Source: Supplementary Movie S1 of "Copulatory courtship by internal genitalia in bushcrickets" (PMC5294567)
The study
The authors use synchrotron in vivo X-ray cineradiography to look inside mating pairs of the bushcricket Metrioptera roeselii. Males carry a pair of hardened genital appendages, the titillators, normally hidden by soft tissue during mating. The study asks what they do.

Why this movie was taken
It records one live couple during copulation. Virgin, wild-caught, unmanipulated animals were fixed to a holder with tape and glue after copulation began. This is a single-panel greyscale transmission image with no stain, colour or structure labels; overlapping parts are superimposed. In the paper's matching figure the male is left and the female right. Parts named there are the male's two titillators and soft phallobasis, and the female's flap-like genital fold and ovipositor. Recorded at 50 fps, 3.06 µm pixels; scale bar 0.5 mm. No clock is printed; many frames in the file are repeats, so playback speed is uncertain.

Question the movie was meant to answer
How, if at all, do the male and female genital parts move and touch each other during copulation?

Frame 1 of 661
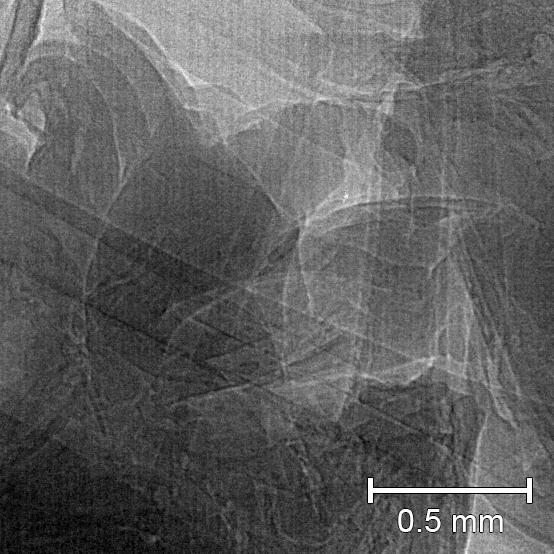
This is the genital junction of a living bushcricket pair, male on the left and female on the right, locked in copulation. The male's phallus combines a soft, deformable phallobasis with two hardened titillators. On the female side, a flap-like genital fold covers the opening of the genital chamber, near the ovipositor base. In this species, other work shows that the male grips the female with his cerci, inserts the titillators into her genital chamber and moves them rhythmically with the phallobasis (PMC7069301). Muscles, probably aided by haemolymph pressure, move the phallic parts. The titillators could stimulate the female, help hold her, or aid spermatophore placement; the movie can test whether they move and what they touch, but not directly what the female senses.

The pair is already coupled: soft-tissue outlines from both sides overlap, with little clear space between them. The dense rounded mass is probably the end of the male's abdomen, which would hide the titillator bases, and the paler fan-shaped sheet between the partners is probably phallobasis. It narrows to a pinch beside the female's rounded outline, where a dark wedge could be a titillator base. These identities are provisional, because projection superimposes structures at different depths, so apparent contact need not be real contact. One frame cannot show whether the male is inserting, withdrawing or resting.

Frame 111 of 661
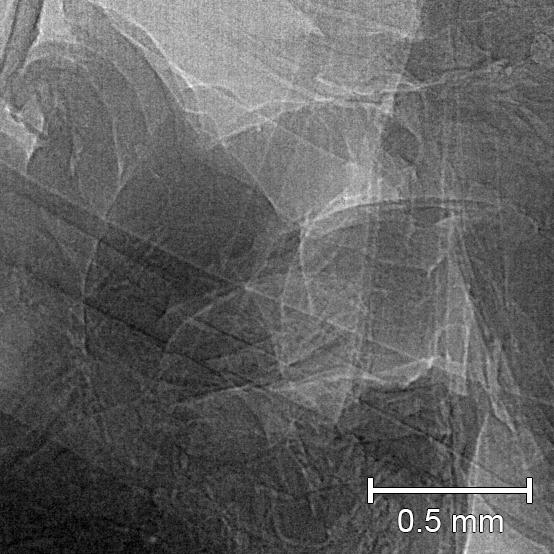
The male's titillators are already inserted at this stage: the authors' labels place their bases at the narrow junction below the fan-shaped phallobasis and the paired prongs, about 0.5 mm long, inside the outline of the female's genital fold. The fold is the largest labelled part. It tapers beneath the male into a free end, and the dark, slender streaks in that tapering end lie well below the labelled prongs, so they are probably stiffened edges of the fold and not titillators. The prongs themselves are hardly denser than the tissue around them, which will make them hard to follow once the labels are gone.

Almost the whole interval is one held image, so the unchanged outlines say nothing about whether the animals are resting. When live motion resumes at its very end, nothing has yet moved by more than about 0.01 mm.

A stiff prong hinged on soft, deformable tissue could be driven by phallobasis movement, and a prong pushing down into the fold would be expected to swing the fold's free end open. Overlap in projection cannot by itself prove that the prongs press on the fold.

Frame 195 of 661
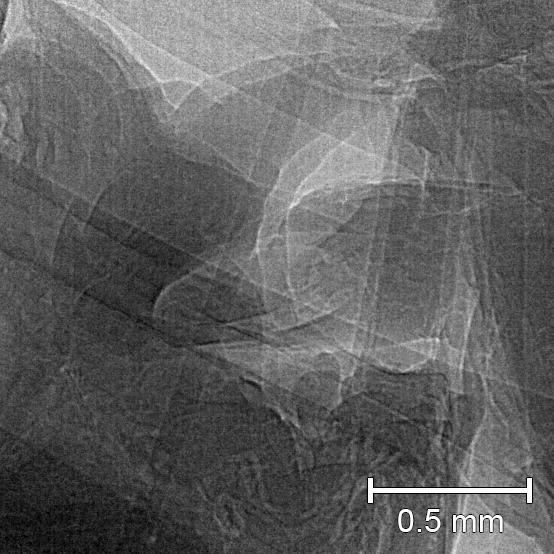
The genital complex is now moving rhythmically on both sides: the male's phallobasis changes shape while the female's genital fold swings up and down. Relative to the female's lower sheet, the streaked free end of the fold rises by early mid-interval, drops back, rises, drops again, and ends about 0.1 mm higher than it began. Her rounded upper outline bobs with it by up to 0.08 mm, so part of the movement is her body being rocked, but the free end moves more than its base, as a hinged flap would.

On the male side, the crease between his lobes moves back by about 0.14 mm overall, with two small forward pushes on the way. The phallobasis at first tapers to a pinched junction; later that pinch opens, and two nested curved edges stand apart there by somewhat under 0.1 mm. Because the phallobasis is soft and folds freely, these edges are probably its membrane borders, although prong outlines cannot be excluded.

Muscle contraction and shifting haemolymph pressure probably deform the phallobasis and swing the parts anchored in it. Two successive down-and-up swings of the fold already suggest a rhythm. The titillators' own path is not resolved, so their pushing the fold open remains an inference.

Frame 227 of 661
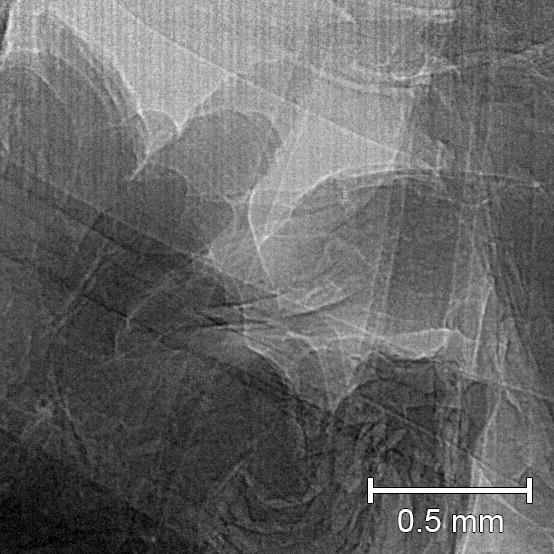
The male makes a forward push and then pulls back sharply, and the female's genital fold first yields and then lifts. During the push, the crease between his rounded lobes advances and deepens, by roughly 0.1 mm in all, and the female's lower sheet is carried away from him by about 0.07 mm. The free end of her fold is tipped slightly downward at the peak of this push.

Late in the interval the direction reverses. The male's crease retreats by about 0.12 mm within a few frames, the sheet that had spanned toward the female gathers into blunt lobes, and a clear space opens in front of them. The female's sheet drifts back toward him and the end of her fold rises by about 0.03 mm relative to its base. The pull-back runs smoothly through successive frames, so it is a real fast stroke.

Muscles probably retract the phallic tissue, with haemolymph redistribution letting it buckle. The female being moved during the push, and following back afterward, means force passes between the partners somewhere, though grip by his other parts could carry it. The titillators' own path is still not resolved, and whether they leave the fold is unclear.

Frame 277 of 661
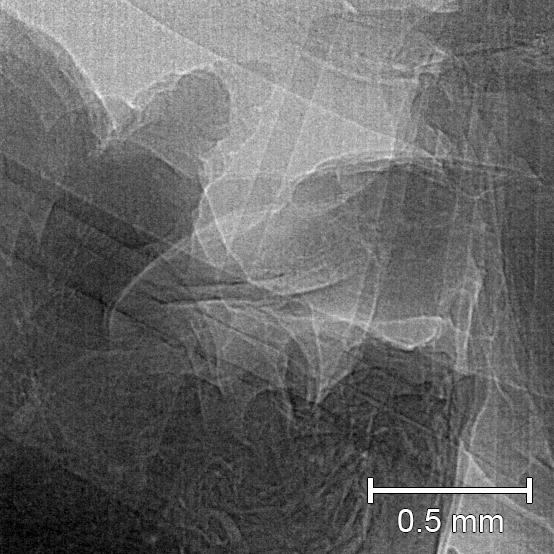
The male's genital complex is cycling: his phallobasis spreads toward the female again and then folds back, so the earlier pull-back was one phase of a repeated movement rather than a final withdrawal. The blunt lobes first re-form a broad fan, with the nested edges about 0.1 mm apart. The male side then advances by about 0.13 mm as those edges converge, and the female's sheet is again carried away from him, by about 0.05 mm, before drifting back. In the last third, the fan shrinks to a blunt lobe, the edges cross, and both they and the male's crease retreat by roughly 0.15 mm.

The free end of the female's fold stays raised. It dips only slightly during the advance and ends about 0.04 mm higher relative to its base, so this stroke opens the fold less than the earlier swings did. The nested edges follow the male more closely than the female, which favours phallobasis borders over female tissue.

Alternating muscle contraction, with haemolymph refilling the soft tissue, probably drives the cycle and could carry prongs hinged on it. A weaker opening of the fold as the male sits farther back would fit partly retracted titillators, but neither their exit nor pressure on the fold is shown.

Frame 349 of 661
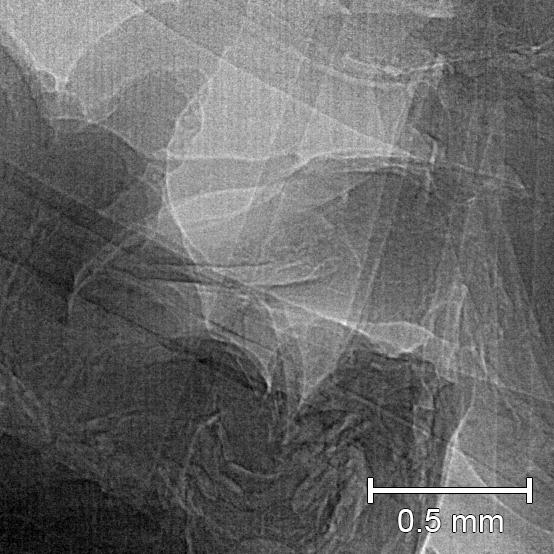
The male's phallobasis goes through two more rounds of spreading and folding, strengthening the case for repeated active movement. It opens into a broad fan, shrinks to a short lobe, broadens again, then folds and pulls back. The last step is the largest: the male's crease retreats by roughly 0.15 mm or more, while the female's upper outline barely moves and her lower sheet shifts toward him by about 0.04 mm.

As he pulls back, the female's genital fold lifts to its highest position so far. Its streaked free end rises by about 0.07 mm relative to its base over the interval, mostly during this last retreat, and also shifts slightly toward the male, much as the rest of her does. A flap that rises when the male withdraws would be expected if something of his had been holding it down, and titillators are the obvious candidate.

The two edges that crossed now line up as one smooth curve, while the curved border on the male side of the fold separates into two close lines. Phallobasis or abdominal membranes turning edge-on could explain both. Alternating muscle contraction and haemolymph refilling probably power the cycle. The prongs themselves are not distinguishable, so their complete withdrawal is not shown.

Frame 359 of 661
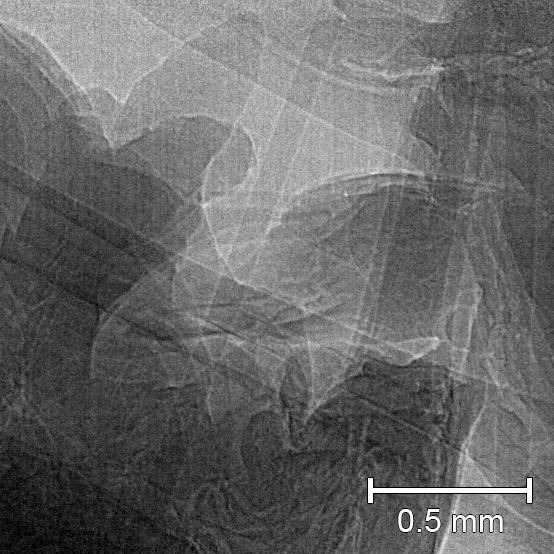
The male's genital complex reverses the last pull-back and drives toward the female, and this stroke pushes her genital fold down. Little happens at first. Then his crease and the curved edge in front of it advance and drop together by about 0.1 to 0.17 mm, while a blunt soft lobe pushes out over that edge. The pale gap between her rounded outline and the male's edge narrows by roughly 0.1 mm.

As he advances, the streaked free end of the fold drops by about 0.09 mm, its two dark edges shearing across one another, while its base at the lower sheet drops by less than 0.03 mm and her upper outline by about 0.05 mm. The fold is therefore swung open and distorted relative to the rest of the female, rather than simply carried along with her.

Muscle contraction and haemolymph pressure probably push the soft base forward, and titillators riding on it would be well placed to press the fold down. That makes this the clearest sign so far of a mechanical effect of the male on the fold. Active opening by the female's own muscles could look similar, and the prongs are not resolved at the point of contact.

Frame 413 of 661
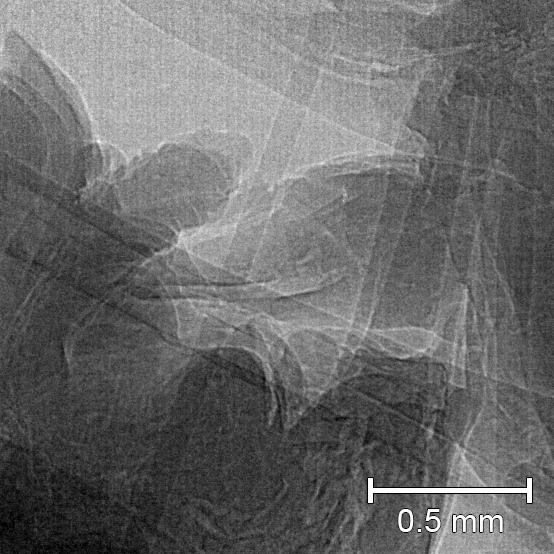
The male's phallobasis runs through about two more spread-and-fold rounds, and the female's genital fold is held low through most of them before lifting as he folds up. The soft tissue first spreads into a broad sheet, shrinks to a small lobe, broadens again, then collapses quickly into a wrinkled lobe. Fine creases now radiate from its pinch, which ends about 0.12 mm back toward the male. Such puckering suggests muscles gathering a flexible membrane as haemolymph leaves it.

The fold partly lifts, then dips again around mid-interval, when its two dark edges briefly merge into one strong line and part again as the flap turns. It then rises, ending about 0.05 mm higher relative to its base. The edges stay slender throughout and converge at the fold's free end beneath the male; they bend and shear with the flap, as stiffened cuticle should.

Two dips accompanying two male rounds strengthen the link between his strokes and opening of the fold. The titillators remain hidden in overlapping tissue, so their tips touching the fold is still inferred. A dense rounded body also bulges up below the fold as the phallobasis collapses; its identity is uncertain.

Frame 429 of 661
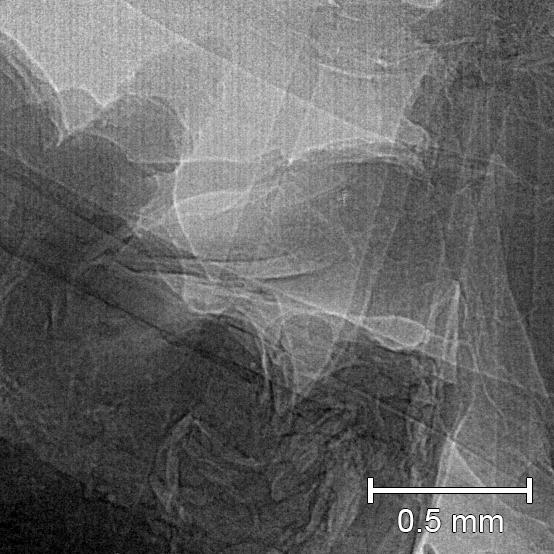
The male's phallic complex makes another pull-back, lifting as it goes, and the female's genital fold rises with it. At first his soft lobes only rearrange: the creases radiating from the pinch fade and a paler lobe shows behind the denser one. Then, late and quickly, the lobes rise, the pinch shifts back by about 0.13 mm, and a long bowed edge stands where the tissue had been bunched, probably phallobasis membrane drawn taut.

The fold's streaked free end rises by about 0.08 mm while its attached side rises nearer 0.06 mm and the female's own outlines only 0.03 to 0.04 mm. This uneven motion is what a flap hinged at its base would do as it swings closed. It reaches its most raised position at the moment the male sits farthest back, which again fits a fold that springs or is pulled upward once the titillators stop holding it down, though the prongs themselves are not resolved.

The dense rounded body below also rises by about 0.1 mm, suggesting it is coupled to the male, and wrinkled folds appear beneath it; their identity remains unclear.

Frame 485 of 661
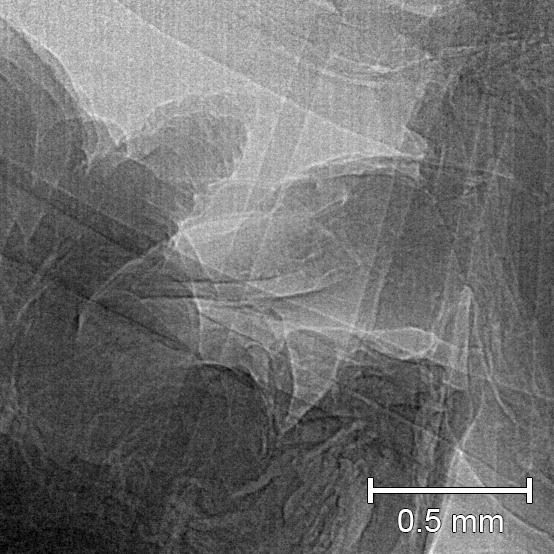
The male makes two more forward strokes, and the female's genital fold is pushed down with each of them. His phallobasis opens into a broad fan, shrinks to a blunt lobe, widens again, then puckers at its rim.

The fold's free end drops quickly at the start, by about 0.09 mm relative to its base, as the male's crease comes forward. It partly lifts, drops a second time by mid-interval, and lifts part of the way again, ending about 0.05 mm lower than at the last pull-back. The female's own outline moves only about 0.03 to 0.04 mm over the interval. The fold thus follows the strokes instead of sinking gradually, which strengthens the mechanical link between male movement and its opening.

Pressure from inserted titillators would explain these dips, and in other observations of this species small titillator movements take place inside the female's chamber (PMC7069301), but the prongs stay hidden here. The dense body below sinks from view while the fan is open, then bulges again about 0.14 mm lower than before, which fits tissue or fluid being displaced.

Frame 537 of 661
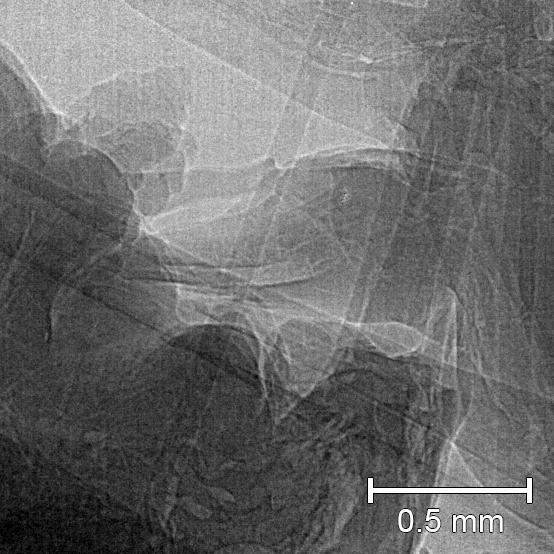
The male's phallic complex goes through two more spread-and-fold rounds and ends in another pull-back, with the female's genital fold dipping in each round and lifting at the end. His phallobasis extends into a broad fan, shrinks, spreads again, then collapses late into small wrinkled lobes with a thin, paler sheet behind them. Its pinch finishes about 0.1 mm back and the male's crease about 0.13 mm back, while the female's outline shifts only about 0.03 to 0.05 mm.

Relative to its base, the fold's free end is pushed down twice, by up to about 0.05 mm, then rises by about 0.07 mm as the male retreats. The same pairing of retreat and closing has now recurred several times, which makes a chance coincidence unlikely. The titillators are not visible as separate outlines, so how far they are withdrawn cannot be read directly.

The dense body below sinks from view while the fan is open and bulges up quickly as it folds. This alternation now recurs, which suggests muscles shift haemolymph or soft tissue between the two regions, though a shared rocking motion could look similar.

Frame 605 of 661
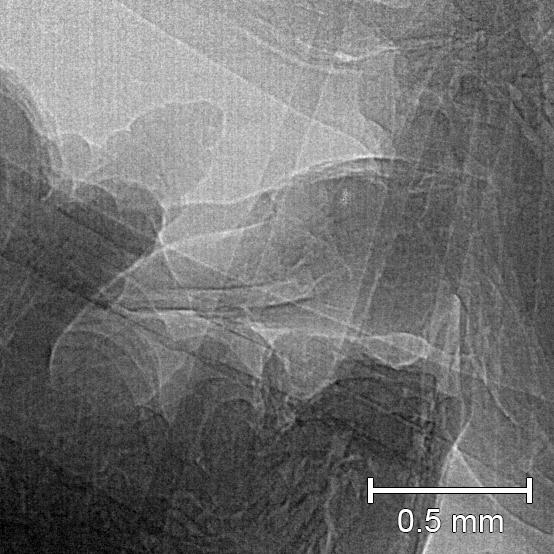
The male's phallic complex reverses the last pull-back with repeated strokes that end in a forward, downward one, and the female's genital fold is lowered again. His phallobasis gathers into a compact lobe, then spreads and regathers twice in modest rounds, and opens late into a broad fan. His crease drops by about 0.13 mm, mostly in the final step, and the pinch advances about 0.07 mm. The female's outline shifts only about 0.03 mm.

The fold's free end goes down by about 0.08 mm overall, and its attached side by about 0.06 mm. This is not one smooth descent: relative to its base it dips with the first strokes, rises by about 0.05 mm when the male next retreats, and dips again as he comes forward. The fold therefore keeps answering individual strokes, but over a smaller range than when it was driven down early in the recording.

The dense body sinks early and bulges only weakly when the lobe regathers, so it does not simply mirror the phallobasis; this weakens a simple fluid exchange and leaves muscle-driven shape change equally plausible. What the titillators are doing inside the overlap remains unseen.

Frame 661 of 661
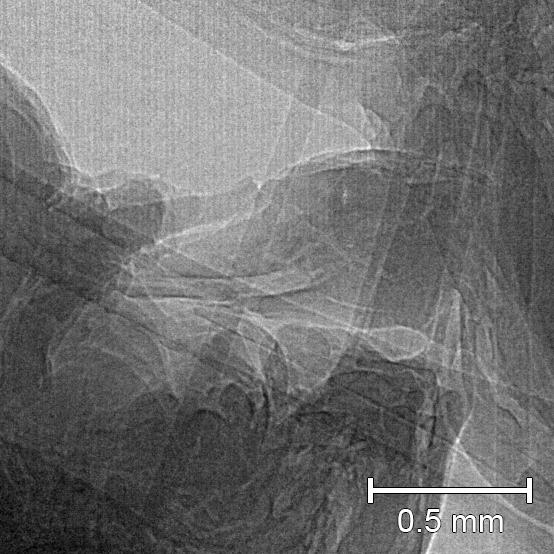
The male's phallobasis completes another spread-and-fold round, while the female's genital fold stays raised and moves mostly with her body. The fan gathers into low lobes, reopens as a tall rounded sheet, then shrinks again and ends compact. At that mid-interval spread, his crease and pinch sit slightly back toward him, by under 0.1 mm, before returning. Earlier spreading often accompanied an advance, so filling of the membrane and the stroke are not locked together; separate muscles and haemolymph shifts probably control them. The dense body below bulges while the lobes are low and subsides when the sheet is tall.

The whole female is pushed down briefly by about 0.03 mm, then rises and settles about 0.03 mm above where she began. Her fold goes with her and changes its angle by only about 0.03 mm, the weakest response so far. With the male now sitting well back, his titillators may no longer reach far enough to press the fold open, but they are not visible and this is a guess.

The recording ends with the pair still coupled and the soft tissue still cycling. It supports a fold that is opened by male strokes and lifts as he retreats; contact force, female sensation and spermatophore transfer remain unshown.

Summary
In this coupled pair, the male's soft phallobasis repeatedly spreads and folds while he strokes forward and back, and the female's flap-like genital fold answers by tipping down and lifting again. Muscles and shifting haemolymph probably drive the male. Times are frame numbers, because playback speed is uncertain; the opening to about frame 109 is one held image, after which I found no repeats.

The authors' labels place the prongs inside the fold's outline at the start. The slender dark streaks visible throughout lie in the fold's tapering free end, so they report the female's fold and not the titillators. From 111 to 195 the fold swings down and up repeatedly. The male pulls back by 227 and 349, and the fold lifts. He drives forward by 359 and the fold is pushed down about 0.09 mm; it rises by 429, dips twice by 485, lifts by 537 and is lowered by 605. By 661 it stays raised and responds weakly.

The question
Both sides move, and their movements are coupled. Male strokes of about 0.1 to 0.15 mm recur roughly every 35 frames, and the fold's position relative to its base follows them without detectable delay (correlation about 0.6). When he advances the fold opens; when he retreats it lifts. The best single case is 349 to 359, where the fold's free end drops about 0.09 mm and its base under 0.03 mm. This fits the authors' caption, which reports titillator tips rhythmically contacting and widening the fold, and the fold rising only when they retract. In the frames themselves the prongs cannot be followed after the labels fade, so tip contact, exit and re-entry are inferred. Projection cannot prove pressure or stimulation.

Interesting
First, the male's crease and junction lie about 0.45 mm farther back at frame 661 than at frame 111, while the female's lower sheet hardly shifts. Over the same time the fold's free end rises about 0.1 to 0.2 mm relative to its base. The labelled prongs are only about 0.5 mm long, so if their bases moved back with the junction they would have left much of the fold. Gradual retraction could thus let the fold close. I am fairly sure of both shifts, less sure of the cause. Tracking prongs marked with a dense coating would test it.

Second, phallobasis spreading is not locked to forward movement: around frame 635 a tall spread accompanies a slight retreat. Separate muscles may control filling and stroke. I am moderately confident. Muscle recordings with simultaneous imaging would test it.

Third, the fold could be pushed open by the male or opened by the female's own muscles in step with him. Zero delay and the distortion at 359 favour pushing, moderately. Shortening the titillators while imaging the fold would separate them; pushing predicts smaller dips.

A dense body below the fold bulges and sinks (413 to 623). It could be displaced soft tissue, fluid or a forming spermatophore; confidence is low.

